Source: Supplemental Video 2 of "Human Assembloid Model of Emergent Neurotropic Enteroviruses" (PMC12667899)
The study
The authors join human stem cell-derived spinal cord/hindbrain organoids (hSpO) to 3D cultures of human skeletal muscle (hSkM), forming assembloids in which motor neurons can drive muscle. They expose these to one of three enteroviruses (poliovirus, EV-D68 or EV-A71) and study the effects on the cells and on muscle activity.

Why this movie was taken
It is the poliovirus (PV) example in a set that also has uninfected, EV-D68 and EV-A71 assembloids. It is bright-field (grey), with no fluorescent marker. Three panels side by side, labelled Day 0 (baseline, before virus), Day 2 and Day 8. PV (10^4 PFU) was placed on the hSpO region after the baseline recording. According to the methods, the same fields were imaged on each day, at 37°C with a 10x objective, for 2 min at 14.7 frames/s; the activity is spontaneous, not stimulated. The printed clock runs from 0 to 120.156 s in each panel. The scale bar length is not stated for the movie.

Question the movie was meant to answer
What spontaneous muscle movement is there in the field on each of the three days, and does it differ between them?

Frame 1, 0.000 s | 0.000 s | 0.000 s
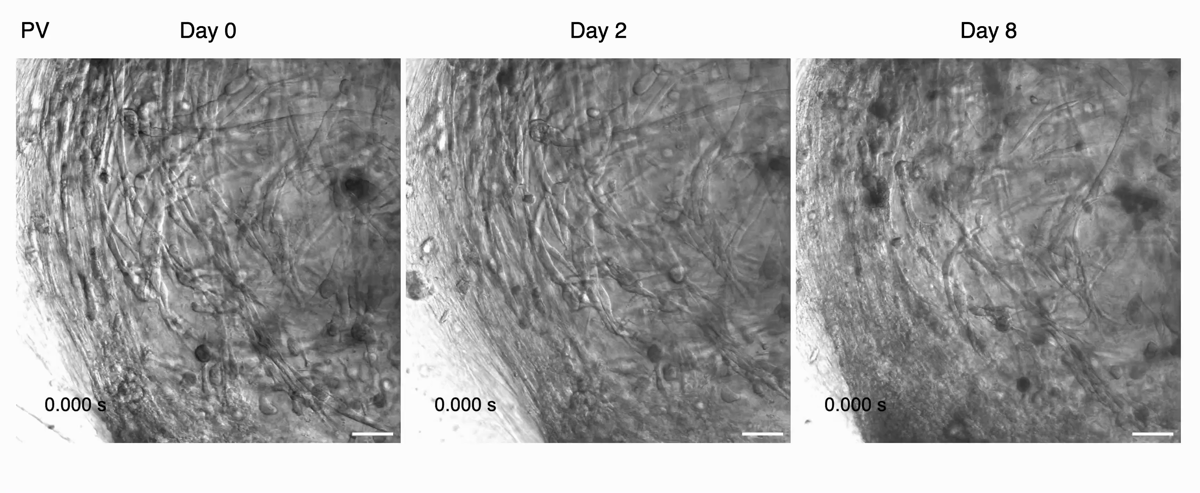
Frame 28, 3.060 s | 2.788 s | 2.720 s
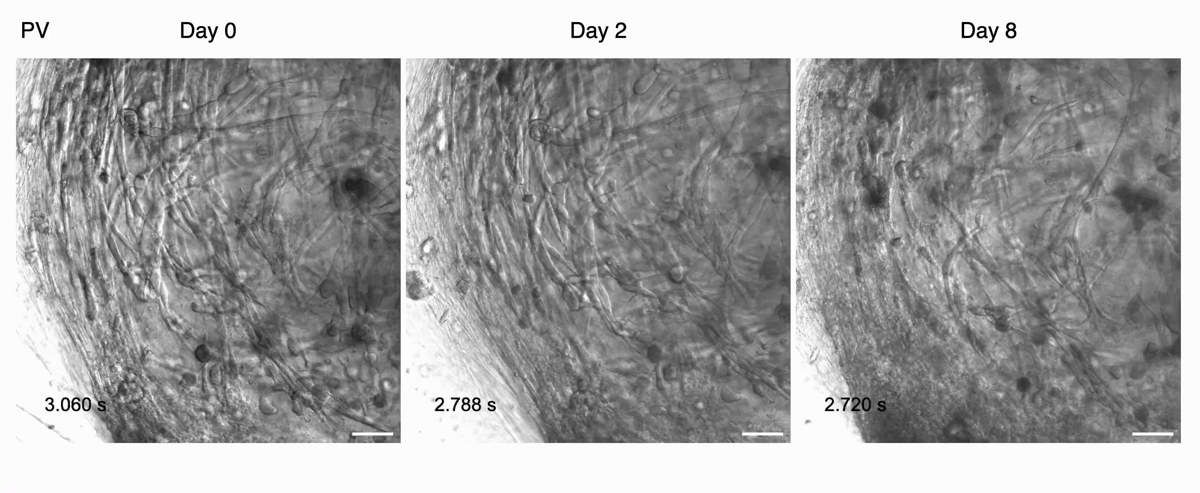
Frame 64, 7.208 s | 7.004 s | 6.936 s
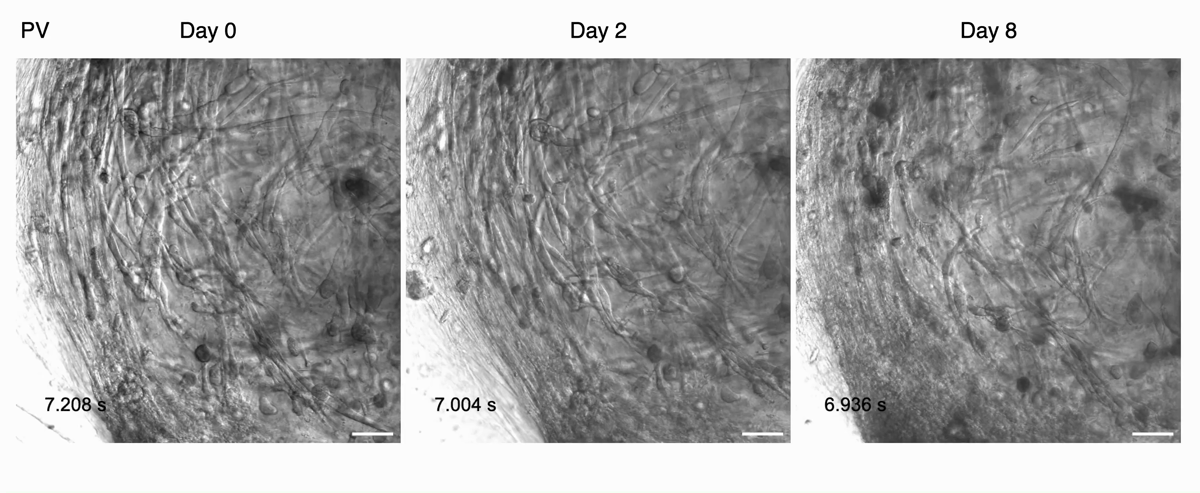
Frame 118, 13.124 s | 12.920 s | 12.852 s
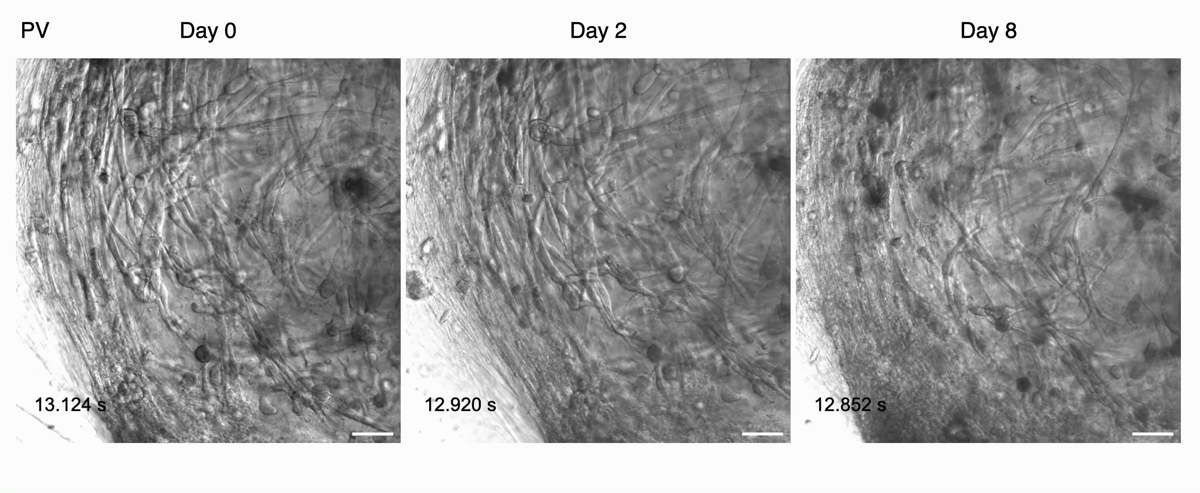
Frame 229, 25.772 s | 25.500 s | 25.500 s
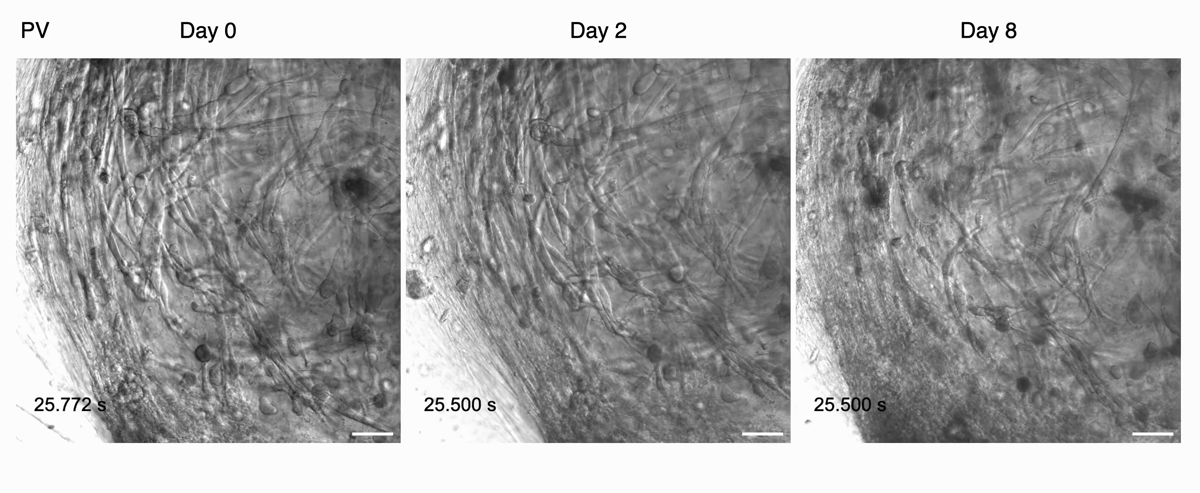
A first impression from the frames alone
Muscle movement is fully kept two days after poliovirus and almost lost by Day 8. Seen: the Day 2 margin and forked fibres contract throughout the two minutes. Movement reaches about nine-tenths of the field, against about three-quarters on Day 0. On Day 8 one small strand still tugs. Known: poliovirus completes a replication cycle in cultured cells within hours, so two days allows many cycles. Inference: virus placed on the hSpO had either not yet disabled the motor neurons that drive this field, or the Day 2 movement does not need them. Spread through neurons to muscle, or late muscle damage, would also fit. The uninfected example keeps moving on all three days, so culture age alone is a weak explanation, but each condition is one field.

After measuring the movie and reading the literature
Muscle still twitches two days after poliovirus
In one filmed field of lab-grown spinal cord and muscle tissue given poliovirus, the muscle moved at least as much two days later as before infection but was almost still by day eight, a time course the authors already plot for 13 fields.

The cause cannot be tested here: no blocker was applied and no filmed assembloid was stained. What can be seen is movement.

In the one poliovirus field filmed, muscle moves at least as much two days after infection as before it and is nearly still on Day 8. I measured local displacement rather than brightness change. Median movement was 0.139, 0.216 and 0.028 px on Days 0, 2 and 8. At a low threshold essentially all tissue blocks moved on Day 2, against 3% on Day 8, and Day 2 movement continued throughout the two minutes. The first reader's area fractions appear at one threshold and are not fixed quantities. One measure went the other way: peaks counted above each trace's own noise gave 12, 12 and 10, because that threshold rises with activity.

Low contrast does not explain the loss: a synthetic 0.2 px shift is recovered in all PV panels, and the uninfected Day 8 panel still moves. Compression might still hide very small movement. The surviving strand is genuine: 30 deflections, all one way, none on a keyframe, of roughly 1 um or less.

The same shape appears in 2 of 2 other infected movies and not in the 1 uninfected movie. The Day 2 increase appears in all four, so it cannot be attributed to virus. The EV-D68 group, unlike its movie, falls by Day 2.

The paper already plots this. In Figure 1E, 13 PV fields average about 33 events on Day 0, 36 on Day 2, 30 on Day 4, 15 on Day 6 and 5 on Day 8. Neither refuting outcome appears in the group means.

The best explanation, inferred, is a lag between infection and failure of motor-neuron drive. In hSpO alone, virus is still rising at two days, PHOX2B+ neurons are present at two days but nearly gone at four, and LDH release exceeds drug-treated controls only from four days. Curare stopped contractions in a similar assembloid. Muscle damage is not excluded.

Two facts sit badly with a simple account. Contraction at Day 4 is nearly intact although PHOX2B+ cells have collapsed in separate organoids: reserve, marker loss before functional loss, or other neurons driving the muscle. And PV+rupintrivir falls with PV at Days 4-6 before separating at Day 8 (eight fields, one differentiation), so rescue looks less clear for PV than the text suggests.

The observation is sound but restates a plotted result. Low interest.

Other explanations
1. Direct infection or late damage of muscle as the main cause: about 15%, not excluded. For: the Day 8 lower margin looks granular; EV-D68 can infect and weaken human muscle without neurons. Against: PV antigen is mainly in hSpO at 2 days; one strand still twitches on Day 8. No muscle stain at Day 8 was found.
2. Day 2 movement is muscle-autonomous: about 7%, untested. Against: curare result in a similar model. The irregular Day 8 strand (CV 0.64) does not decide.
3. Culture age, batch, handling or focus as the main cause: about 8%. Against: uninfected video and 40-field uninfected group keep activity; synthetic-shift control. For: Fig 1E shows PV+rupintrivir falling at days 4-6 to about the PV level (8 fields, 1 differentiation), so a batch decline may add to the PV curve.
4. Virus-induced hyperexcitability on Day 2: about 5%. Block correlation rises Day 0 to Day 2 in 3 of 3 infected movies (PV 0.23 to 0.42; EV-D68 0.15 to 0.25; EV-A71 0.14 to 0.38) but also in the 1 uninfected (0.11 to 0.19). Median movement rises in all four too. The PV rise is larger, but with one field each this cannot be assigned to virus.

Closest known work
PMC12667899 (source, opened): nearest; same experiment and time course plotted. Nothing in the observation is left as new.
PMC12413549 (opened in passages): EV-D68 in human engineered muscle without neurons; stimulated twitch force about half of mock at 2 dpi and lost by 7 dpi. Same: loss within a week. Differs: virus, no nerve, early loss.
PMC10127580 (opened in passages): EV-D68 in rat cortical networks; firing reduced from 8 h. Differs: virus, neuron type, no muscle, faster loss.
PMC13517452 (opened in passages): EV-A71/EV-D68 in neuromuscular organoids, SNAP25 cleavage; says contractile activity remains to be quantified; no PV.
PMC7815649 (opened in passages): poliovirus in motor-neuron-enriched neural tissue, cell death at day 7; no muscle readout in those passages.
PMC12590865 (opened in passages): similar uninfected assembloid; curare stops contraction.
Andersen 2020, cited by the source for its method, was not found in the search and not read.

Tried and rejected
Raw frame differencing as the measure: rejected, keyframe spikes dominate Day 8. Event counts thresholded on each trace's own noise: these did not separate the days (12, 12, 10) and were set aside for the reason given. Low contrast as the cause: not supported by the synthetic shift. Virus-specific rise in synchrony on Day 2: not supported, uninfected rises too. Seeing the Day 8 strand by eye in four stills: no obvious change; the trace is the evidence. Not run: matching the same fibres between days.

